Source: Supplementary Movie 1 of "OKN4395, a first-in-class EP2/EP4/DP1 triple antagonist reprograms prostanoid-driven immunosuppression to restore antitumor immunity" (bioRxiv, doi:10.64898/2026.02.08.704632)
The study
The authors characterise OKN4395, a small-molecule antagonist of the prostaglandin receptors EP2, EP4 and DP1, in human immune cells, tumour co-cultures and mice, alone and with PD-1 blockade.

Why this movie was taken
It belongs to a 3D T cell tumour-killing assay. Human bladder carcinoma 5637 cells, which make PGE2 and carry PD-L1, express EGFP (green) and were seeded in ultra-low-attachment wells. After 24 h, human donor CD3+ T cells were added at 5 per tumour cell; no T cell label is described. Four panels: untreated (top left), OKN4395 10 µM (top right), pembrolizumab (anti-PD1) 10 µg/mL (bottom left), both (bottom right). The caption says the green area is the tumour spheroid area assessed over time; the grey background appears to be transmitted light. Co-culture lasted 5 days, imaged every 2.5 h; spheroid area was measured on maximum intensity projections. A clock starts at 00H00M00S (top right). Scale bars 350 µm.

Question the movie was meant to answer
How do the tumour spheroid and its surroundings change over time in each of the four conditions, and do the conditions differ?

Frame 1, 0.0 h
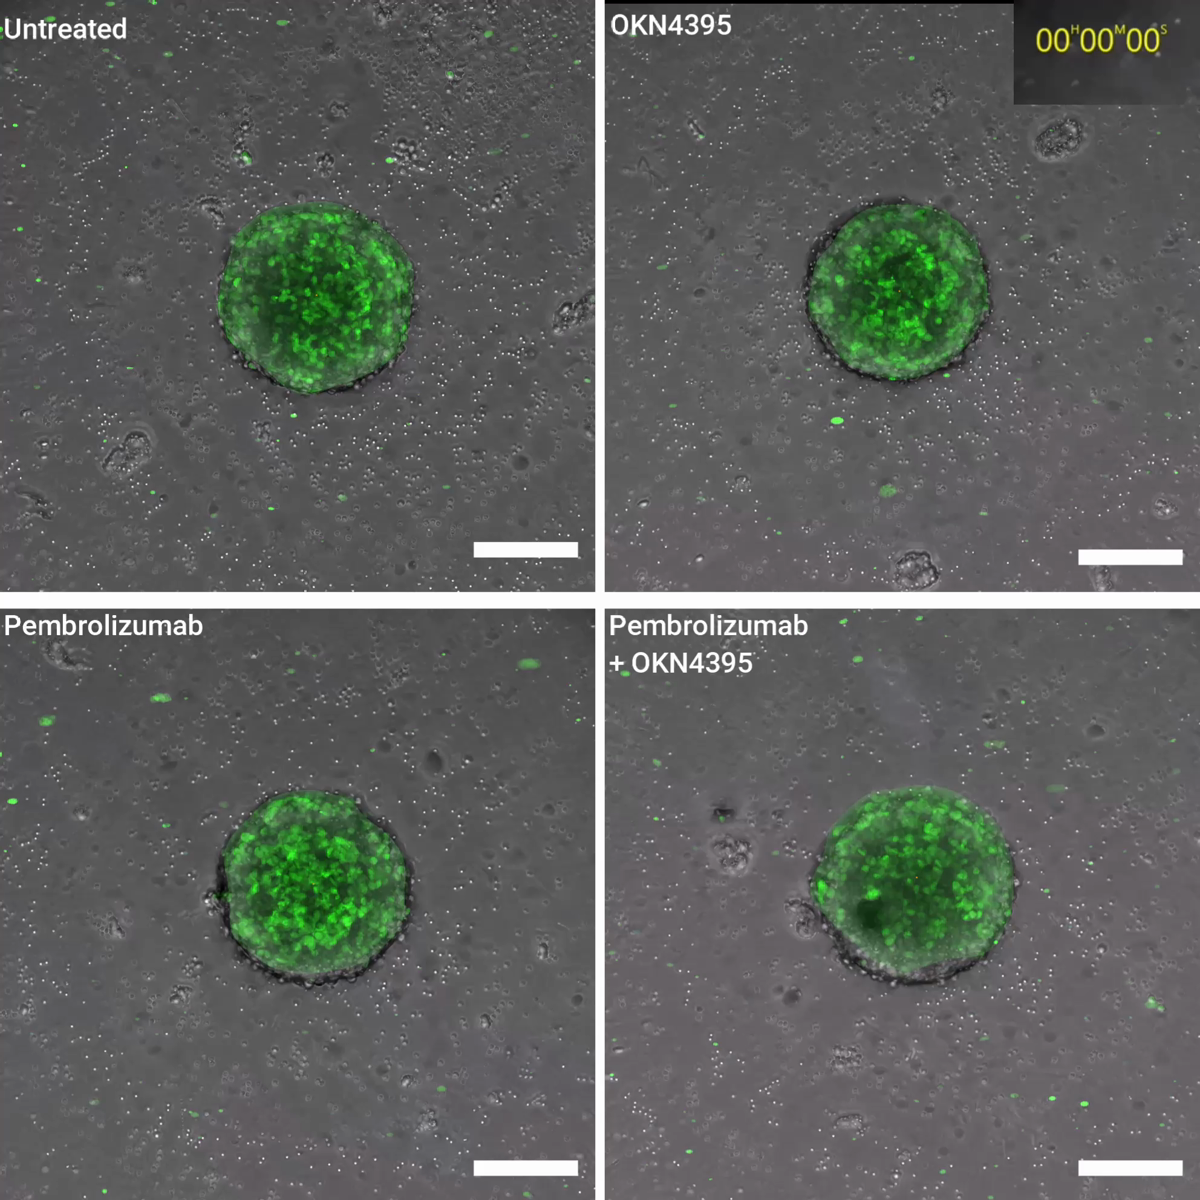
The 5637 bladder carcinoma cells, denied a surface to grip, have adhered to one another and built one compact spheroid per well. EGFP marks tumour cells that still hold cytosolic protein, so its area reports tumour mass, though dying cells can stay bright until their membranes leak. The small refractile cells scattered around each spheroid are probably the unlabelled CD3+ T cells.

To kill, T cells must reach the spheroid, recognise it (here probably as foreign donor tissue) and deliver perforin, granzymes and cytokines. The tumour can restrain them in two ways. In other work, PGE2 acting through EP2 and EP4 raises cAMP and dampens T cell receptor signalling, IL-2 response and proliferation, while PD-L1 engages PD-1 and blunts costimulation. OKN4395 blocks the first brake and pembrolizumab the second, so the experiment asks whether releasing either or both lets T cells destroy more tumour.

At time zero no attack is evident. All four spheroids are rounded, smooth-edged and about 600–680 µm across, with the combination spheroid slightly the largest, so it has no head start. The presumed T cells are mostly dispersed singly, without the large clusters that would suggest activation. A few loose EGFP-positive cells or fragments and some clumps of debris lie outside, probably left from spheroid assembly.

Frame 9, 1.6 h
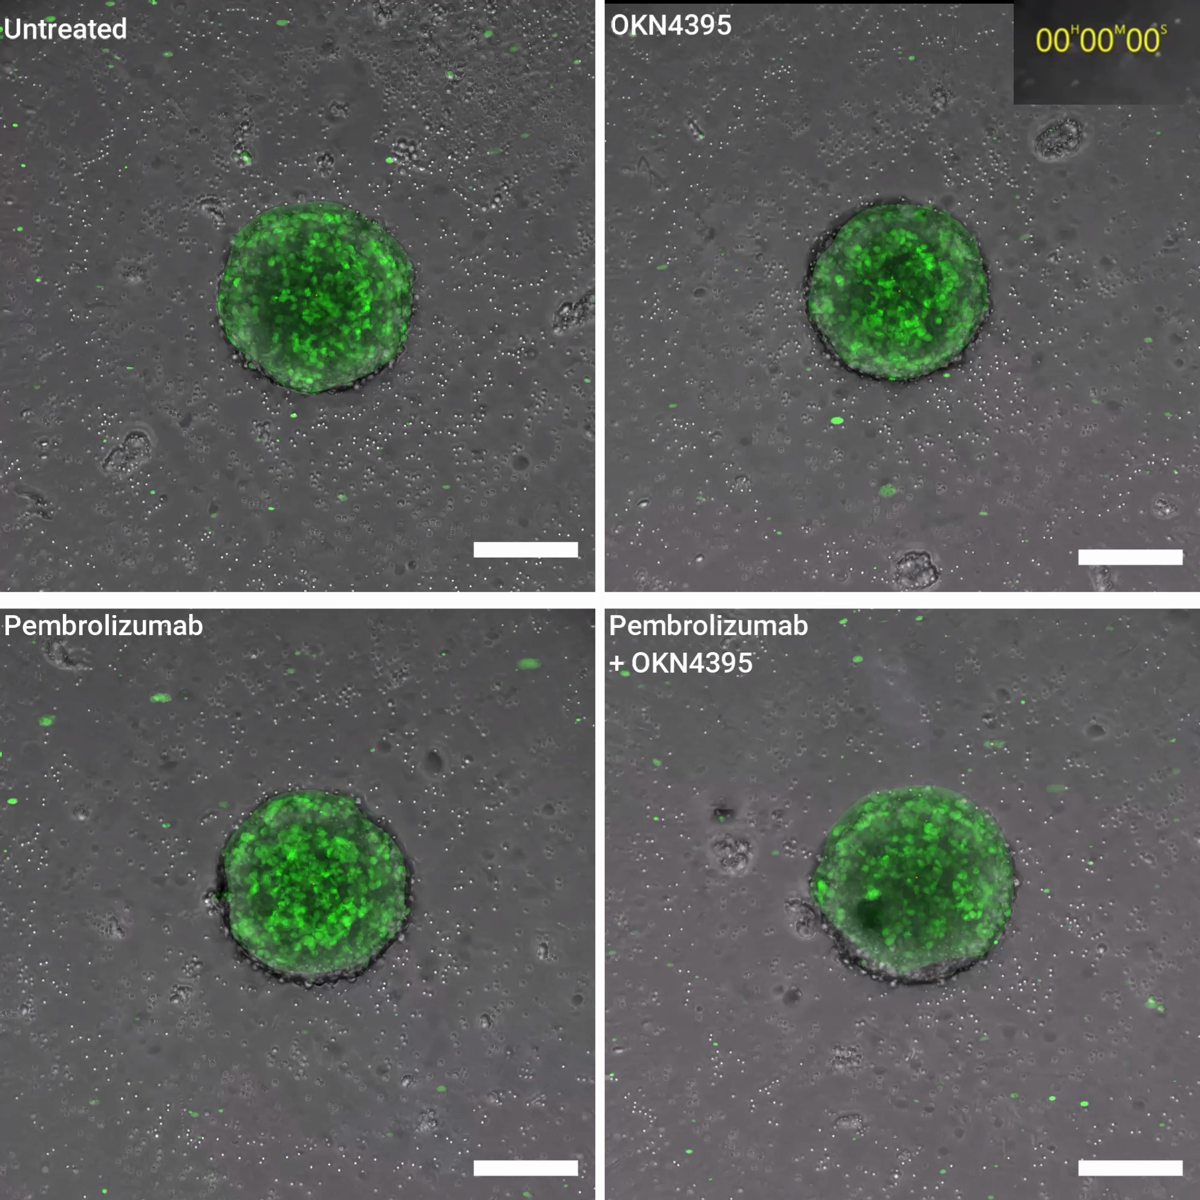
No biological time has passed: the movie's clock still reads zero and every tumour cell and presumed T cell sits exactly where it was, so this is the first time point held on screen. With imaging every 2.5 h, the next real view of the co-culture has yet to come. Living T cells crawl several micrometres a minute in other work, so even the loose single cells would have shifted noticeably had an hour or more elapsed.

The stillness therefore says nothing about whether the T cells are idle, inhibited or already engaging the tumour, in any of the four conditions. The four intact spheroids remain the starting baseline.

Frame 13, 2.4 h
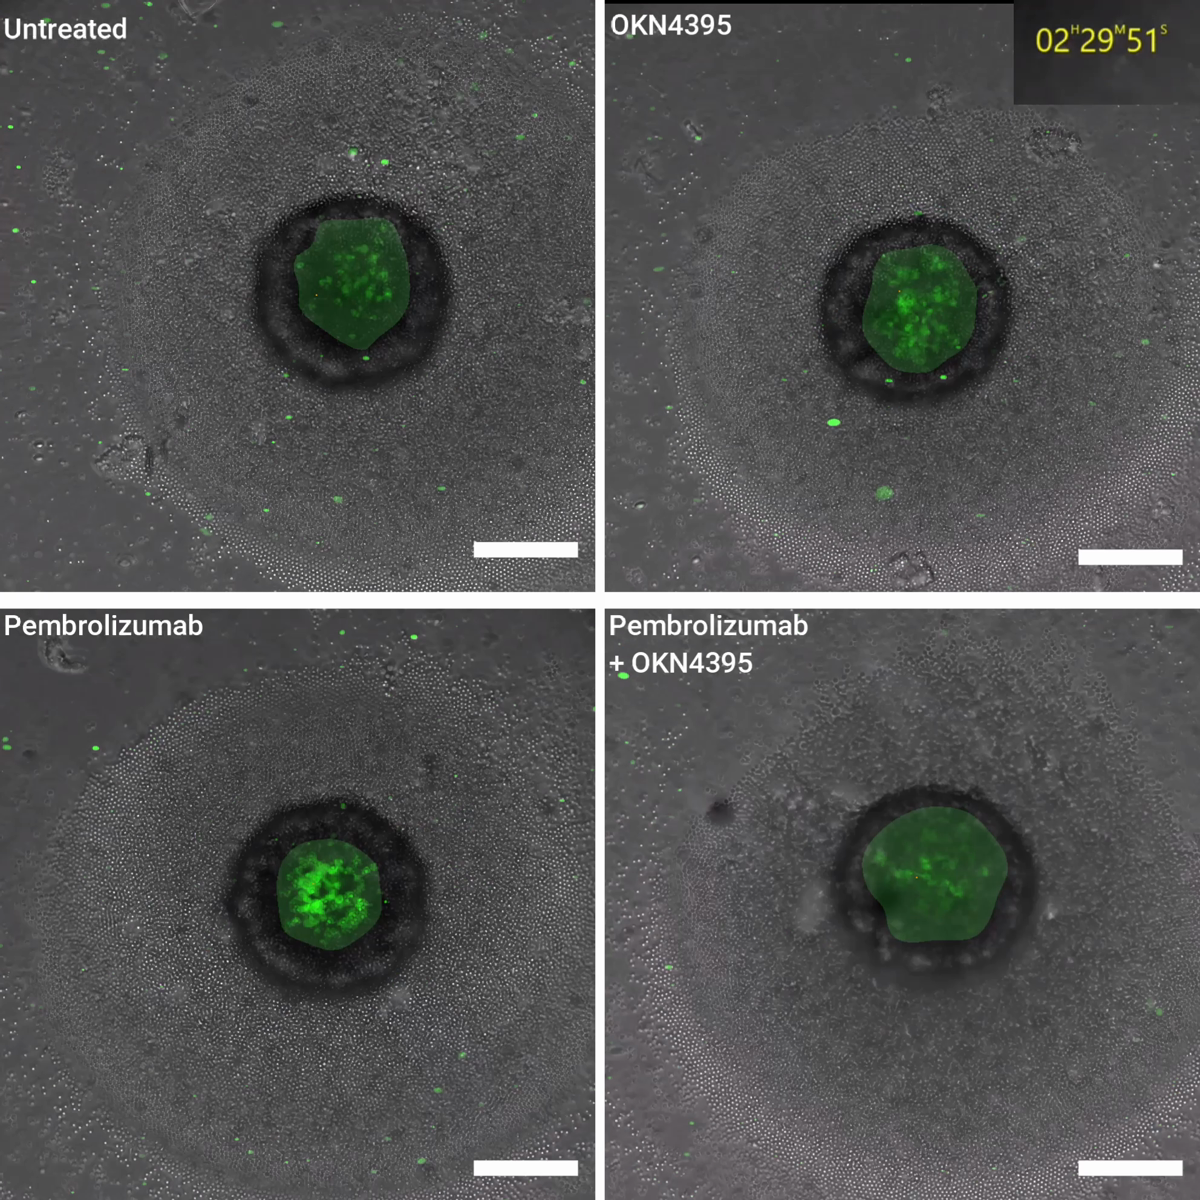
The T cells have now reached the tumour: in all four wells, thousands of small round cells have settled into a dense sheet encircling the spheroid. Division cannot supply that many in 2.5 h, so they most likely sank from suspension. The sparse refractile cells I earlier called T cells were therefore probably mostly leftover cells and debris, and time zero was probably imaged before or just as the T cells were added. They lie evenly spaced, often in near-hexagonal packing, without the clusters expected of activated T cells.

The EGFP area has shrunk to about 350–480 µm across, but a dark body of nearly the original width, about 650 µm, remains around it. Killing the entire outer shell this fast, equally without drug, is unlikely. More probably the T cells heaped over the spheroid hide its edge, perhaps with a focus shift; tumour compaction could contribute. The combination keeps the largest EGFP area, so no treatment benefit is visible yet.

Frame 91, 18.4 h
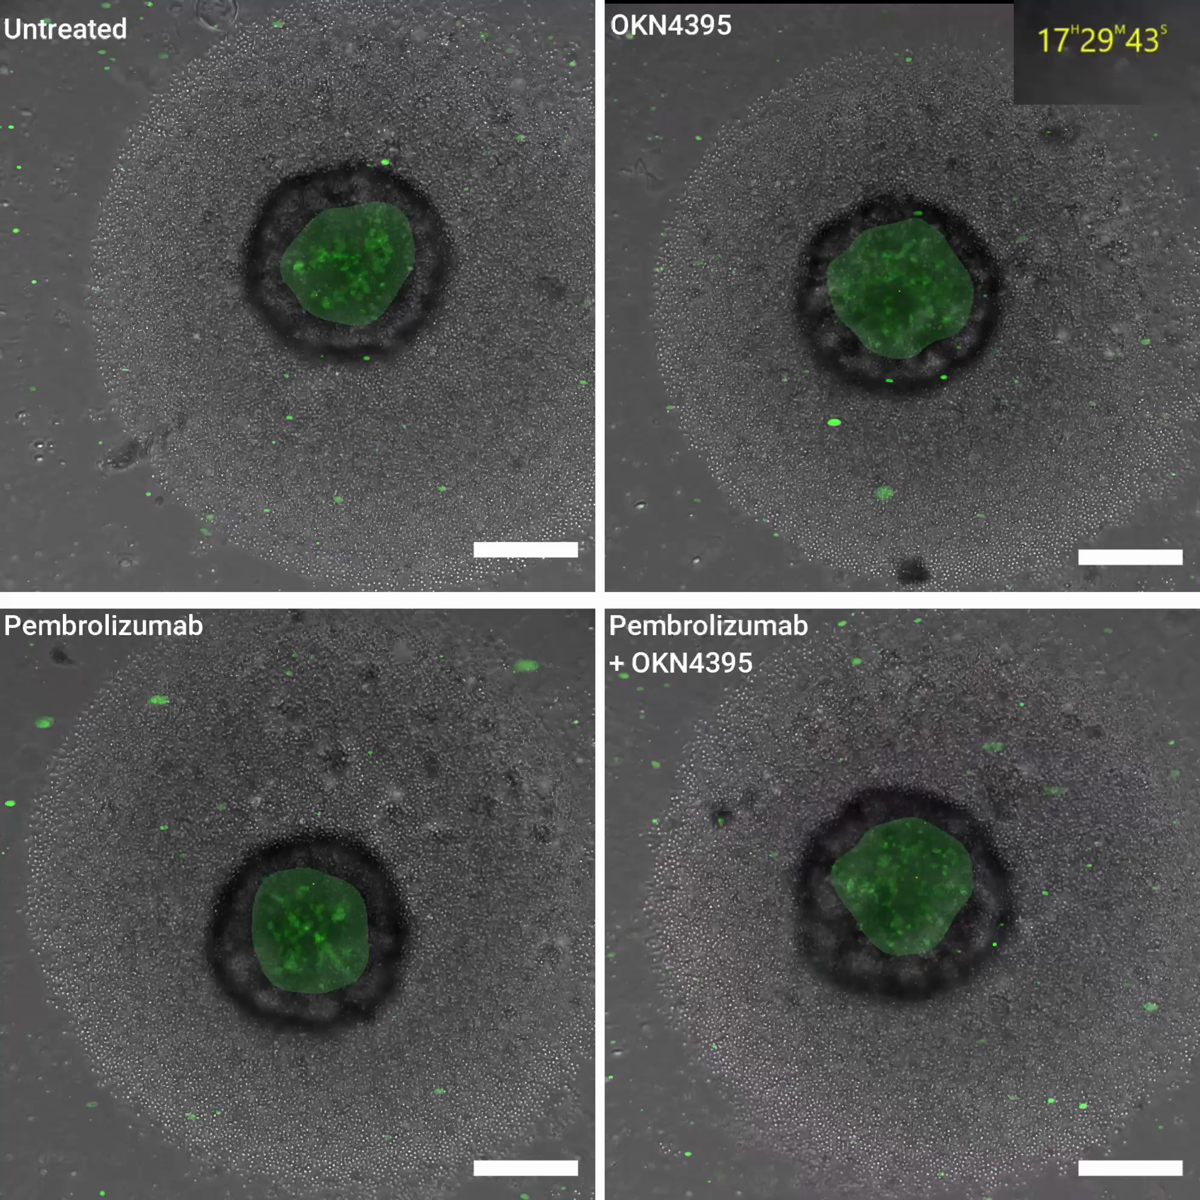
Over these 15 hours the T cells have gathered around the tumours but show no clear net killing. Stragglers outside the sheet have largely joined it, giving it a sharper border, and its near-hexagonal packing has become rougher. That fits T cells crawling and touching, though settling down the well wall could contribute. In the pembrolizumab and combination wells, dark clumps build up within the sheet, most evident from about 12 h. They may be early T cell clusters, as form during activation in other work, but without a label debris or dying cells remain possible.

The tumours persist everywhere: the dark bodies are slightly wider (roughly 680–730 µm), through modest growth or attached T cells. The EGFP area is about 30% larger in both single-drug wells and little changed in the combination, which no longer leads. The combination's area dips by a fifth at 15 h, when its well blurs, then recovers by 17.5 h, so focus alone can produce an apparent tumour loss there. The early EGFP shrinkage was therefore not the start of progressive destruction; its smooth, uniformly filled, shifting outline suggests an analysis mask. Such a lag is plausible, since resting T cells usually need a day or more to arm and divide.

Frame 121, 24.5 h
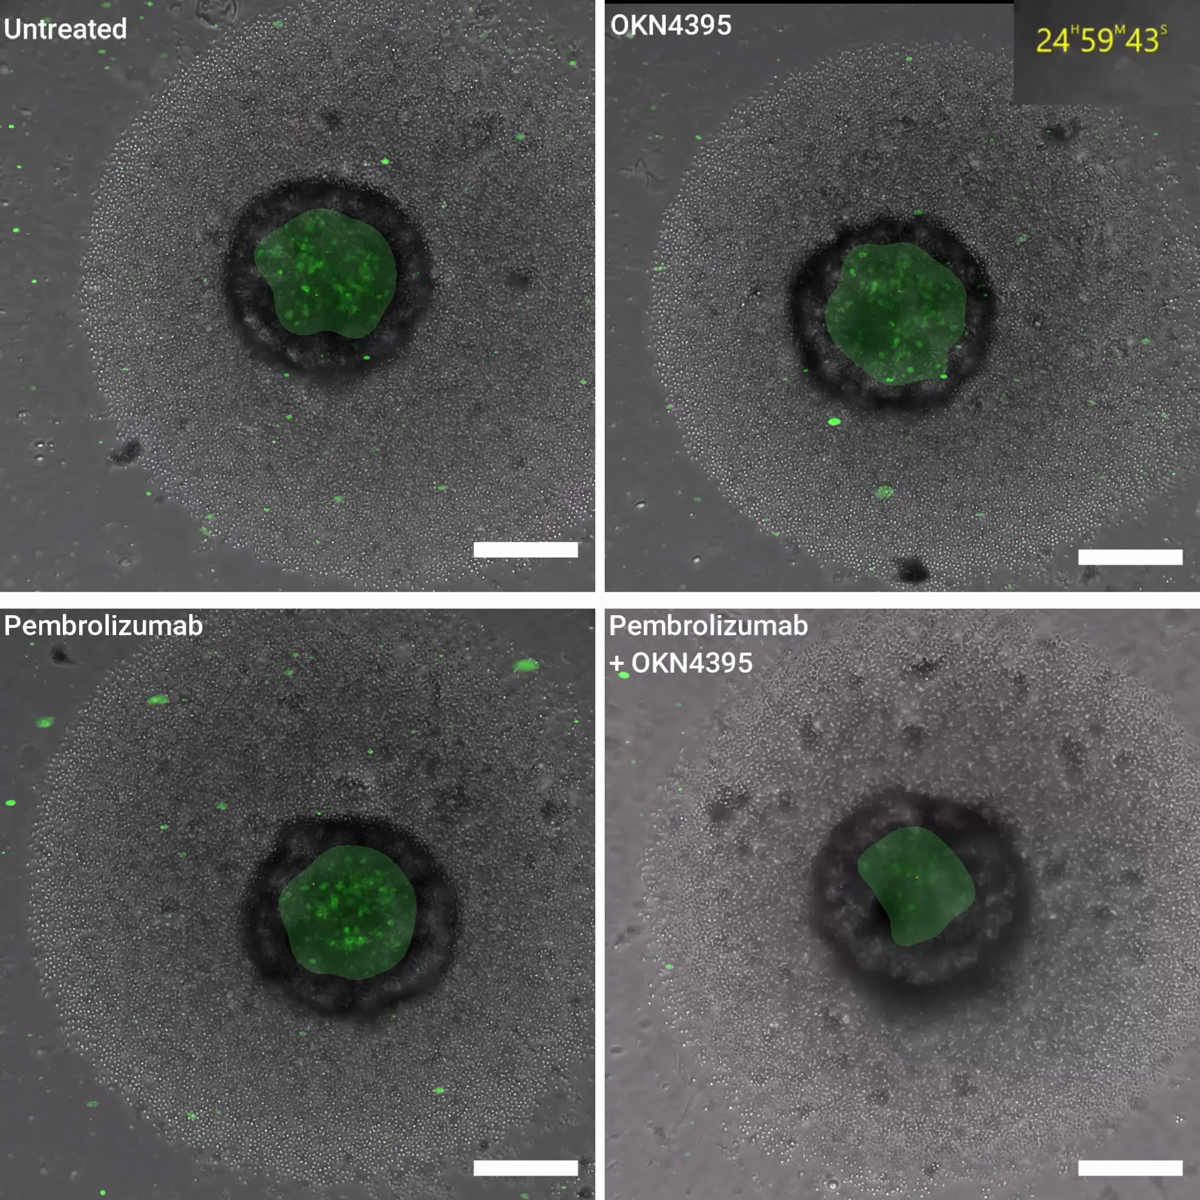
No tumour can yet be said to be dying: the combination well appears to diverge first, but the change is probably mostly optical. Between about 17.5 and 25 h on the clock, its bright EGFP-positive cells fade and the EGFP area falls by about a third, becoming notched, mostly after 20 h. Permeabilised tumour cells would leak EGFP, so early damage is possible. Yet the dark body stays about 720 µm wide, the well brightens and blurs, and nearly all loose EGFP-positive objects, which hold fixed places, vanish together. The same well lost and regained EGFP area with an earlier blur. A faint tint beside the spheroid has straight edges, so it is an image effect and not leaked EGFP.

Many T cells there look like short rods rather than round cells, which could mean polarised crawling but appears with the blur, so it is weak evidence of activation. Dark clumps multiply through the sheet, a better though still unlabelled hint that T cells are clustering.

The other three tumours keep their bright cells, with stable or slightly larger EGFP areas; pembrolizumab alone forms some clumps but no visible tumour loss.

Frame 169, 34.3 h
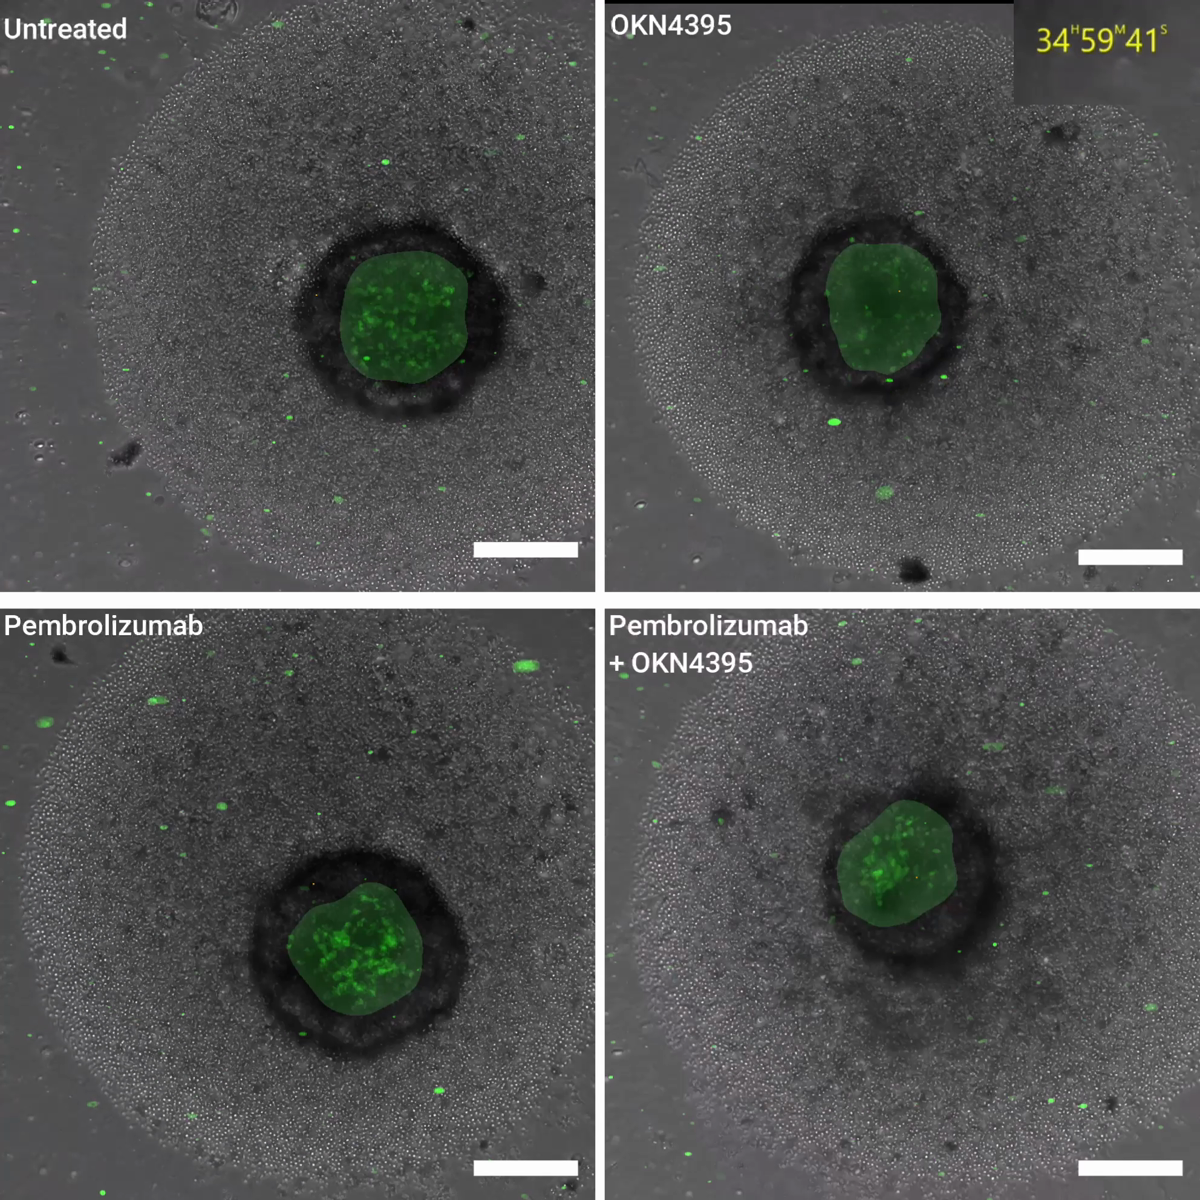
The tumours in both OKN4395-containing wells are now getting smaller, consistent with T cells beginning to destroy their outer layers once prostaglandin signalling is blocked. From about 30 h, the dark body narrows from roughly 690 to 630 µm with OKN4395 alone and from about 710 to 620 µm with the combination, while it stays near 700–730 µm in the untreated and pembrolizumab wells. With OKN4395 alone, the EGFP area also falls by about a fifth and most bright cells dim, as leaky tumour cells would. Tumour compaction or shedding of attached T cells could contribute.

The combination's bright tumour cells and loose EGFP-positive objects reappear as the image sharpens, so its earlier EGFP loss, and probably the rod-like T cells, were largely optical. Its separate clumps give way to darker, rougher patches near the tumour, as do parts of the OKN4395 sheet, probably T cells crowding together or debris.

The untreated spheroid shifts almost 300 µm within its sheet without shrinking, so this is displacement, not killing.

